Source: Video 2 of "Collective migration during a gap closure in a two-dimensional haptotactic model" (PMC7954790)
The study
The authors grow sheets of MDCK cells (a dog kidney epithelial line) on glass carrying either light-patterned gradients of the adhesive protein fibronectin or uniform fibronectin coatings. They film gaps in these sheets to test how the amount of fibronectin under the cells affects cell behaviour around a gap.

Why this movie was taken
It is the control for the gradient movies, with a uniform, high fibronectin density (about 1 µg/cm2). Cells grew for 2 days around a circular PDMS stencil 200 µm in diameter, which was then lifted off to leave a cell-free circle. No drug treatment is mentioned. Single panel, transmitted light (a related figure says DIC), with no fluorescent marker. The printed clock runs from 0 to 323 min; the methods state one image every 2 min. The length of the white scale bar is not stated for the movie. Identified from file number and supplement list; another movie (Movie 4) shows a uniform low-density coating.

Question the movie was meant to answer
How do the gap area and outline, and the cells at its edge and farther back, behave over time on a uniform coating?

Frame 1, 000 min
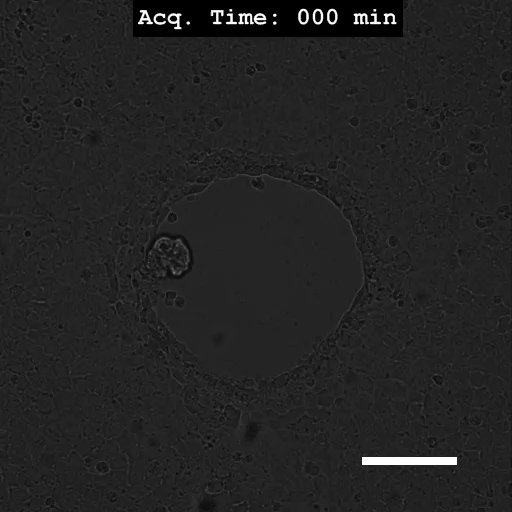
An MDCK sheet is an epithelium whose cells hold one another through E-cadherin junctions coupled to actomyosin, and grip the fibronectin beneath through integrins. Lifting the stencil gives the cells around the circle a free edge without deliberately wounding them. In other MDCK work with stencil-made gaps, closure combines two means: edge cells crawl inward on lamellipodia, pulling against the matrix, and a multicellular actomyosin cable along the rim contracts like a purse string; crawling tends to dominate where matrix covers the gap [PMC4510701]. Cells farther back can follow by spreading and moving, with tension passed through their junctions. Because fibronectin here is dense and uniform, crawling should have ample footing on all sides, with no built-in directional cue; the test is how edge and followers share the work.

At the start the sheet is confluent and the gap fully open, nearly round and still carrying the stencil's shape. The rim cells look crowded and compact, several lying flattened along the margin, probably because they grew against the PDMS wall. Their edge is smooth over most of its length, with only small, faint bulges along the lower right and no broad lamellipodia or leader-cell fingers evident, so migration has not visibly begun. Smoothness alone cannot show a cable, since actin is unlabelled. A clump, probably detached cells or debris, sits at one margin and could locally obstruct or hide advance.

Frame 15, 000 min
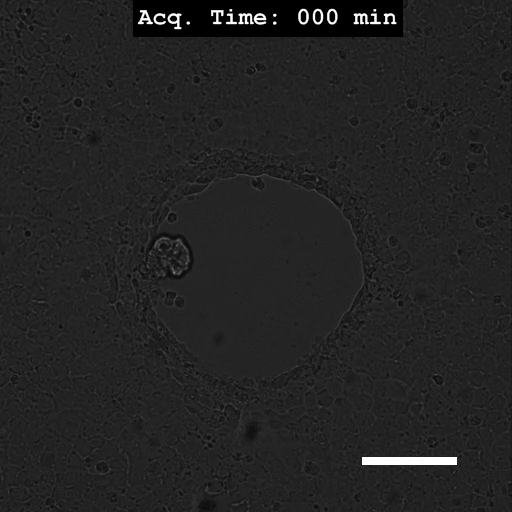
The sheet has not visibly changed, and the printed clock still reads 0 min, so this is the same starting state held on screen rather than a stretch of cell behaviour. The rim cells keep the same compact arrangement and smooth margin, the cells behind them keep their places, and the clump still sits against the edge. The stillness therefore says nothing about whether the edge cells pause before migrating, or whether the sheet recoils when the stencil is lifted. Any retraction in the moments before filming would already be built into this outline. It remains the baseline against which inward crawling or rim contraction can be judged.

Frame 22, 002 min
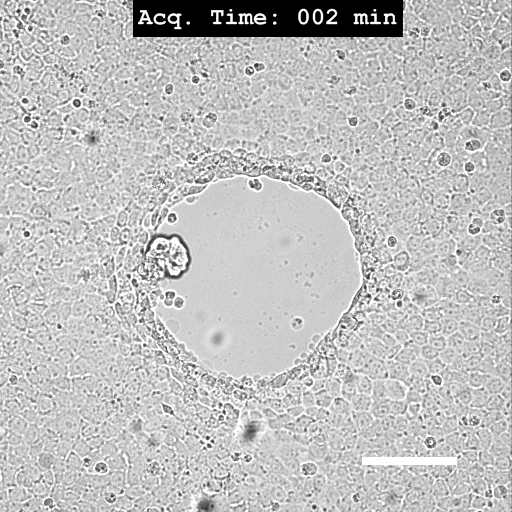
The sheet has not measurably begun to close: after two minutes the rim cells still outline nearly the same gap, and the cells behind hold their places. This is expected, since crawling MDCK edges typically advance only a fraction of a micrometre per minute. The much brighter exposure now shows a compact, refractile rim backed by flatter cobblestone cells with visible nuclei, which supports crowding against the stencil wall.

Some rim cells carry small, clear, rounded bulges into the gap, clearest along its lower right margin, where traces were already present at 0 min. They look more like blebs than lamellipodia: cortical actomyosin pressure probably pushes out membrane that has come loose from the cortex, perhaps after the stencil peeled away. A rounded cell newly seen inside the gap probably drifted in, since it is separate from the rim.

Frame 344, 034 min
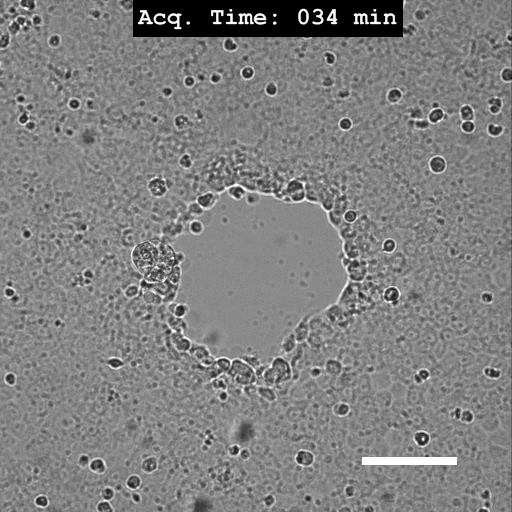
The sheet has begun closing the gap. After little advance in the first ten minutes, rim cells moved inward from all sides, and by 34 min the opening has lost roughly a third of its area. If it began near 200 µm across, the edge averages about half a micrometre per minute, a plausible crawling speed.

Closure is uneven: the near-circle has become polygonal, with the lower right margin advancing and straightening while a corner on the right lags. There and on the left, pale, thin margins lie ahead of rounded cell bodies, suggesting lamellipodia gripping fibronectin. The smooth, sharp upper right rim could instead be under cable tension, but actin is unlabelled.

The clump does not block closure as I had feared. It rounds up and first shifts outward, roughly 15 µm away from the gap, and rim cells then appear on its gap side. The edge therefore passes it partly because the clump retreats, and perhaps also because cells move beneath it. The loose cell wandered off, supporting drift. Followers' borders are lost to defocus, so their contribution remains unclear.

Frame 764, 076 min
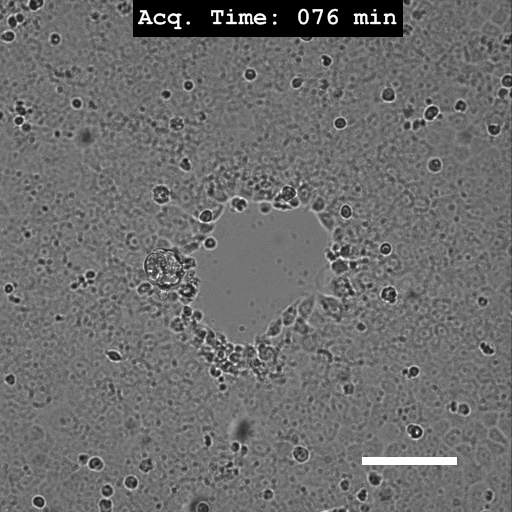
The sheet keeps closing by crawling: from 34 to 76 min the gap loses rather more than a third of its remaining area, with the edge averaging about 0.4 µm/min, somewhat slower than before. Rim cells on the right lose their bright, refractile border and extend a faint, thin margin ahead of their bodies, filling the corner that had lagged. Along the lower right margin, compact cells flatten into wedges pointing into the gap. Both changes suggest lamellipodia spreading on fibronectin, although focus may soften the border. Straighter stretches above could still be under cable tension.

Cells at the lower left and bottom behave differently, breaking up into clusters of small refractile spheres while the edge still creeps forward. That is probably heavy blebbing, perhaps with some dying or extruded cells.

The clump now turns and travels inward, though not as far as the edge beside it, as though carried on the moving sheet. Behind the rim, the blurred texture of the sheet and the rounded cells on it also drift gapward, fastest near the edge and fading with distance. This drift reaches about 0.2 µm/min below and to the lower right of the gap but is close to zero above it. Followers therefore probably move as well, and unequally around the gap, though loose cells can drift.

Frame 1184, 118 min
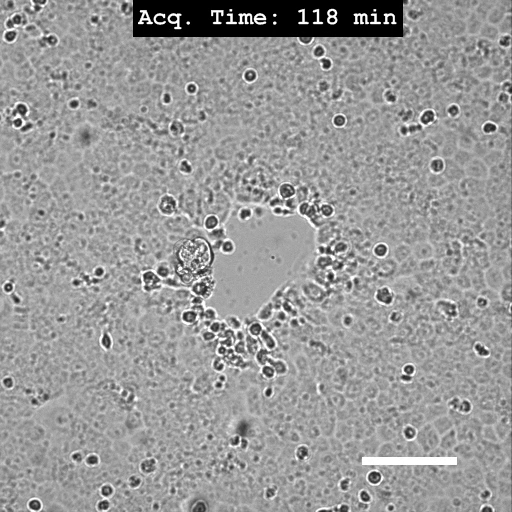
The sheet keeps closing at a nearly steady edge speed, about 0.35-0.4 µm/min if the gap began at 200 µm. The opening loses about two fifths of its remaining area by 118 min, much as before, although the same advance now counts for more in a smaller gap. Advance is uneven: bottom and side edges move well inward while the top creeps only a few micrometres, leaving a lopsided polygon.

Lower right rim cells carry a thin, clear margin ahead of their bodies and fill the right-hand corner, favouring lamellipodial crawling. Their outline also straightens, so cable tension may contribute.

The wedge-shaped cells there now look broken into refractile lumps, and at the bottom the edge outpaces the spheres behind it. Flat cells are probably advancing beneath rounded or extruded ones. The clump now moves about twice as fast as its neighbouring edge, so carriage by the sheet alone cannot explain it; it may also roll or be pulled.

Rounded cells near the gap drift inward more than most distant ones, strengthening the case that followers move.

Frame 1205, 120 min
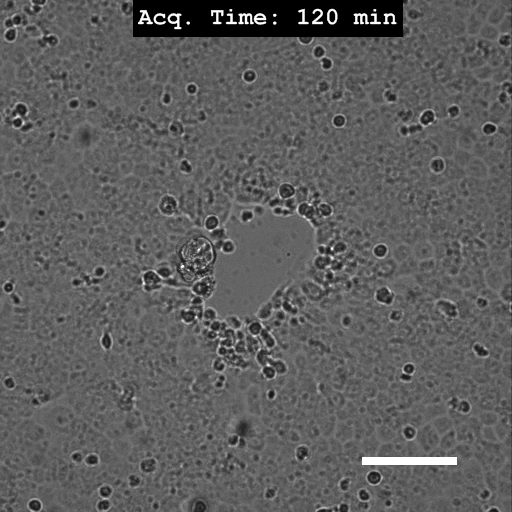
The sheet does not visibly advance in these two minutes. At its recent pace, the edge would move less than a micrometre, too little to distinguish here, so this is not evidence of a pause. The rim cells keep the same lopsided outline, straight along the lower right, and the flat sheet behind them holds its arrangement. The overall dimming is an exposure change.

The faster movement is in material resting on the sheet. The clump shifts slightly gapward while its neighbouring edge stays put, supporting my view that it partly moves independently. Refractile lumps on the right margin change shape slightly, which would fit blebbing, since blebs typically turn over within about a minute, although jostling would look similar.

A tiny speck drifts across the open gap, and several rounded cells make small shifts in different directions. Loosely attached cells are therefore imperfect tracers of the sheet, which makes my earlier evidence that followers move more tentative.

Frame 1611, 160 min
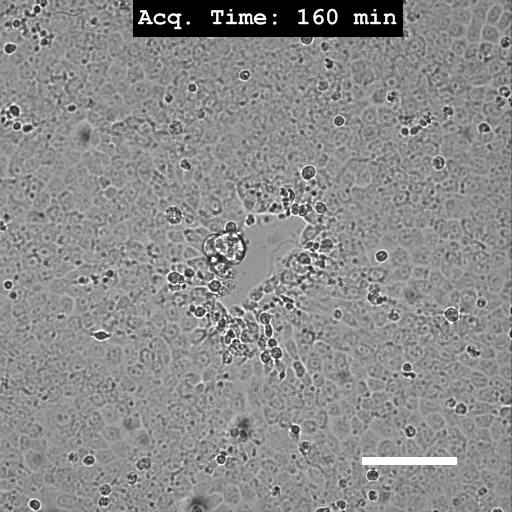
The sheet keeps closing, but inward migration is clearly anisotropic. The gap loses about half its remaining area in 40 min as the left and lower right edges approach each other, while the top margin barely moves, turning the polygon into an oblique slit with pointed ends. A uniformly contracting purse string would tend to round the gap, so this favours crawling at different local speeds, with faint, thin margins at the lower right probably marking lamellipodia. Tension may still keep the long edges straight, so a cable is not excluded.

Sharper focus resolves the followers: the sheet behind the rim remains continuous, and below the gap several cells are elongated toward it. They are probably stretched by edge cells pulling through their junctions, better evidence of follower involvement than drifting rounded cells, though their earlier shapes were blurred.

The clump again outruns the sheet and now overhangs the left margin, hiding part of it and making the remaining area slightly uncertain.

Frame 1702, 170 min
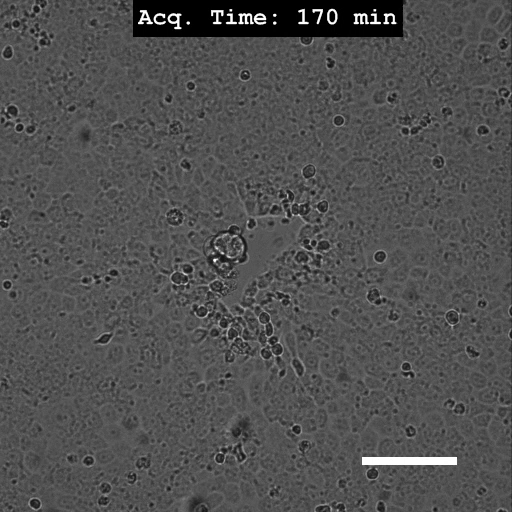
The sheet keeps closing at its earlier speed, so in ten minutes the now narrow slit loses roughly a quarter to a third of its remaining area. The lower right rim cells advance about half a micrometre per minute, and a faint, thin front runs roughly 10-15 µm ahead of their bodies. That front is probably a broad lamellipodium spreading over the fibronectin. The upper right point also blunts as neighbouring cells fill it, while the top margin creeps only a few micrometres. This unequal advance with a protruding front continues to favour local crawling, though a contractile cable could help pull in the corner and actin is unlabelled.

Below the gap, a pale follower keeps its long axis toward the opening and tapers away from it into a narrow neck, ending in a compact body. It is probably drawn out by cells ahead pulling through its junctions while its rear stays attached, although it could be elongating by its own migration. The compact body has become darker and narrower since 160 min, so a cell contracting or starting to round is another possible reading. Flat cells farther back hardly move and stay continuous.

The clump keeps creeping gapward by about 4 µm, close to the pace of the advancing edge.

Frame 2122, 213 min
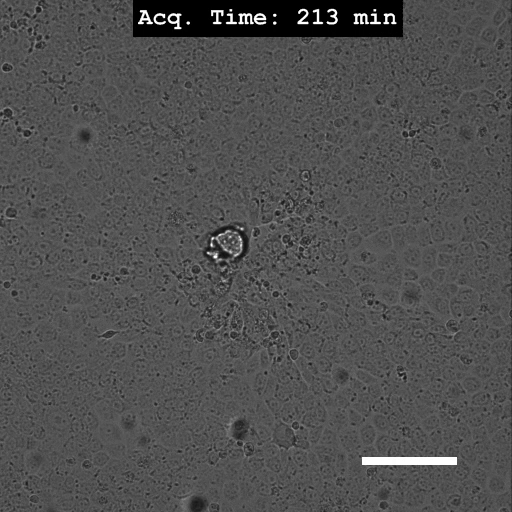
The sheet appears to have sealed the gap. The lower end of the slit fills first, by about 180-190 min, and the last smooth patch, next to the clump, disappears by about 205-210 min, leaving at most a remnant beneath the clump. A bright seam lies along the top margin. The lower right cells advance at an unchanged 0.5-0.6 µm/min until contact, while the top edge creeps to meet them at about half that speed or less. This asymmetric ending, with no late acceleration, favours crawling over uniform purse-string contraction, though tension may have helped bring in the last edges. A thin lamellipodium may have covered the last patch before cell bodies filled it, so the exact moment of sealing is uncertain.

After contact, E-cadherin junctions are probably forming across the seam, but they are unlabelled. Flat followers, now in focus, move toward the closure site from below and the right, most near the seam and less farther back, while cells above it hardly move. The stretched cell still spans forward, its compact body shifting gapward while a process trails behind; this rear attachment supports stretching or its own migration. Rounded cells fade largely because of focus, not proven death or reintegration.

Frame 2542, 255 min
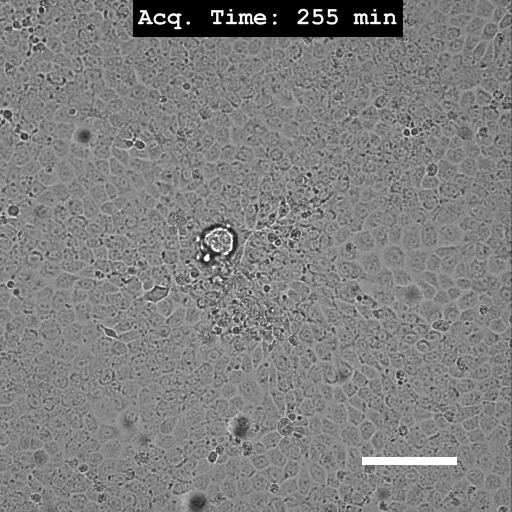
The sheet stays sealed but has not stopped moving. Flat cells below and to the right keep migrating toward the seam, by roughly 7-18 µm in 42 min (about 0.2-0.4 µm/min), whereas cells above it shift only a micrometre or so. The lopsided inward flow that closed the gap therefore outlasts contact, probably because the followers' polarity or junctional pull has not relaxed. As the clump shifts off part of the closure site, it uncovers cells and a bright seam with no opening, making a remnant gap less likely. The compact stretched cell moves gapward in step with the flat cells beside it and largely loses its trailing process, suggesting that its rear adhesion let go.

Farther below, a dark, angular cell shrinks and rounds over about 30 min, with neighbour borders radiating from it. This could be early extrusion, when neighbours contract around a cell, or mitotic rounding, but neither expulsion nor division is visible. Another dark, angular cell appears left of the closure site late on, perhaps starting similarly. Within the refractile cluster, a rounded body loses its outline among granular lumps, fitting blebbing or death, while the underlying sheet stays continuous. The sharper cobblestone borders partly reflect brighter exposure, not proven junction maturation.

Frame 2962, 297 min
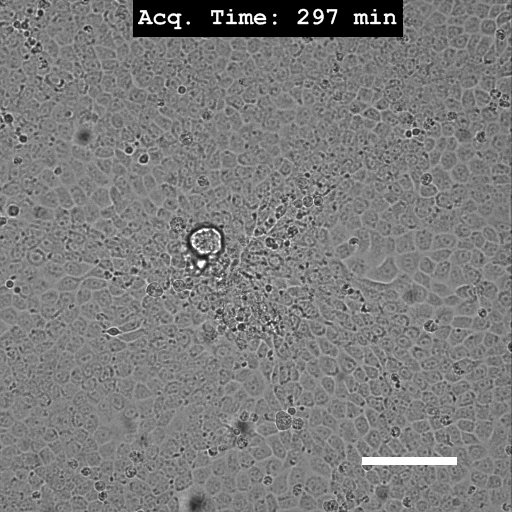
The sheet stays sealed and its inward flow slows, most flat cells below the seam now shifting only 2-6 µm in 42 min, while individual cells remodel and some are probably being eliminated. As the clump moves farther off the closure site, only continuous sheet appears beneath its former position. The dark, angular cell left of the site contracts and rounds into a small, granular body by about 280 min, the sequence I suspected. Its lumpy surface favours apoptosis with extrusion, but expulsion is not visible. The rounded cell farther below remains granular and undivided for over 40 min, making mitosis less likely, though not excluded. The compact body of the formerly stretched cell fades away between about 267 and 275 min without leaving a hole, so it too was probably lost or broken up.

Right of the site, a flat, polygonal cell develops a bright, curved margin from about 267-275 min, and a neighbour's border cuts in from its opposite side. By 297 min it is smaller, darker and triangular. This looks like a cell contracting or being squeezed, much as the other two began, although one spreading margin on it or its neighbour is also possible.

Cells below the seam still radiate toward it, beneath the persistent refractile bodies, so polarity or tension from closure has not fully relaxed.

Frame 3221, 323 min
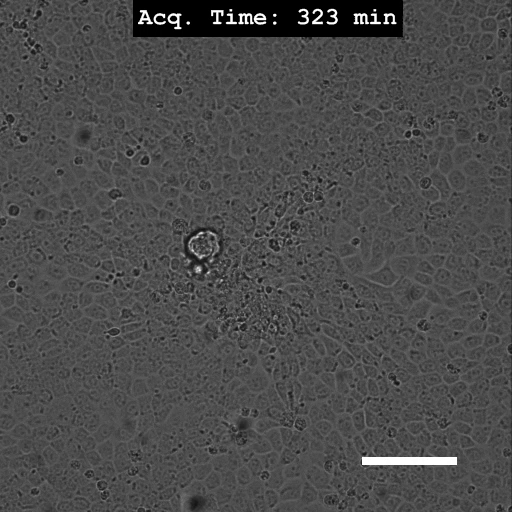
The sheet stays sealed about two hours after apparent closure, and its inward flow has largely died away, while single cells keep reshaping and some are probably dying. Well below the seam, a large, granular, rounded cell holds its shape until about 305 min, then collapses into irregular lumps within a few minutes; another left of the closure site loses its round outline over about the same time. No daughter pairs appear, so this favours late apoptosis or lysis over mitosis, though detachment could contribute. Neighbours remain continuous around the lower remains, as expected if their junctions preserve the barrier, and no hole opens.

Right of the site, the flat cell keeps its bright, curved margin to the end and becomes still darker and more angular, with neighbours occupying the smooth area beside it. Steady contraction or squeezing by neighbours fits this better than a spreading lamellipodium, and it may be heading for the rounding seen in the other two, but it has not rounded or left the sheet.

Cells below the seam still radiate toward it, so closure has restored continuity before regular packing. Overall, uneven advance favours crawling with coupled followers, but unlabelled actin leaves a cable's contribution unresolved.

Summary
MDCK cells form an epithelium coupled by junctions and anchored to fibronectin through integrins. Removing the stencil exposed a free edge, and the rim cells moved inward to restore continuity. At 0 min the gap was nearly round. After little advance in the first ten minutes, about a third of its area was gone by 34 min, more than half by 76 min and roughly three quarters by 118-120 min. If the gap began at 200 µm, the edge averaged about 0.4-0.5 µm/min. A thin, faint front ahead of the lower right cell bodies suggests lamellipodial crawling. Advance was unequal, so the circle became a polygon and, by 160 min, an oblique slit. The slit filled from its lower end and appeared sealed by about 205-210 min, without a late acceleration, although a clump hid part of the site until later. Followers stayed continuous, and the sheet below and to the right flowed toward the gap. From 213 to 323 min the sheet remained closed. That flow continued to about 255 min and then died away, while a few cells contracted or rounded and some collapsed, probably dying. Cells below the seam had not fully relaxed into regular packing.

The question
The movie answers this mostly. It clearly shows gap area falling to apparent closure (0, 34, 120 and 213 min), and continuous sheet where the clump had been supports sealing (255-323 min). The gap did not stay round on the uniform coating: the top margin advanced early (0-40 min) but then crept at half the speed of the lower right edge or less. Farther back, cells moved gapward too, at about 0.2-0.3 µm/min just behind the rim and fading toward zero about 200 µm from the centre. This flow was strong below and to the right and almost absent above, and it outlasted contact (213-255 min). Defocus before about 185 min means that the earlier flow is read from blurred texture and rounded cells. The division between crawling and purse-string contraction is unresolved because actin is unlabelled. One uniform-density movie cannot show the effect of fibronectin amount.

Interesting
First, closure was lopsided despite a uniform coating, and the followers shared the asymmetry: the sheet above hardly flowed. Local differences in crowding, cell damage or tension may break symmetry. I am confident of the unequal advance, not its cause. Replicate gaps with labelled actin, traction maps and measured fibronectin would show whether direction is random.

Second, compact rim cells broke into refractile spheres while the edge advanced past them, and granular material remained near the seam at 323 min. Crowded or stencil-damaged cells may bleb, die or be extruded as flat neighbours move beneath them. This is moderately likely, since loose debris looks similar. Membrane and caspase reporters with z-stacks would test it, as would a gentler barrier.

Third, three cells around the site turned dark and angular after closure. The one below and the one on the left rounded and lost their outlines at about 305 min; the one on the right was still contracting at 323 min. Residual inward flow or tension could favour elimination there, but this is speculative and the timing may be coincidental. Caspase and myosin reporters, junctional laser cuts and comparison with an ungapped sheet would test it.

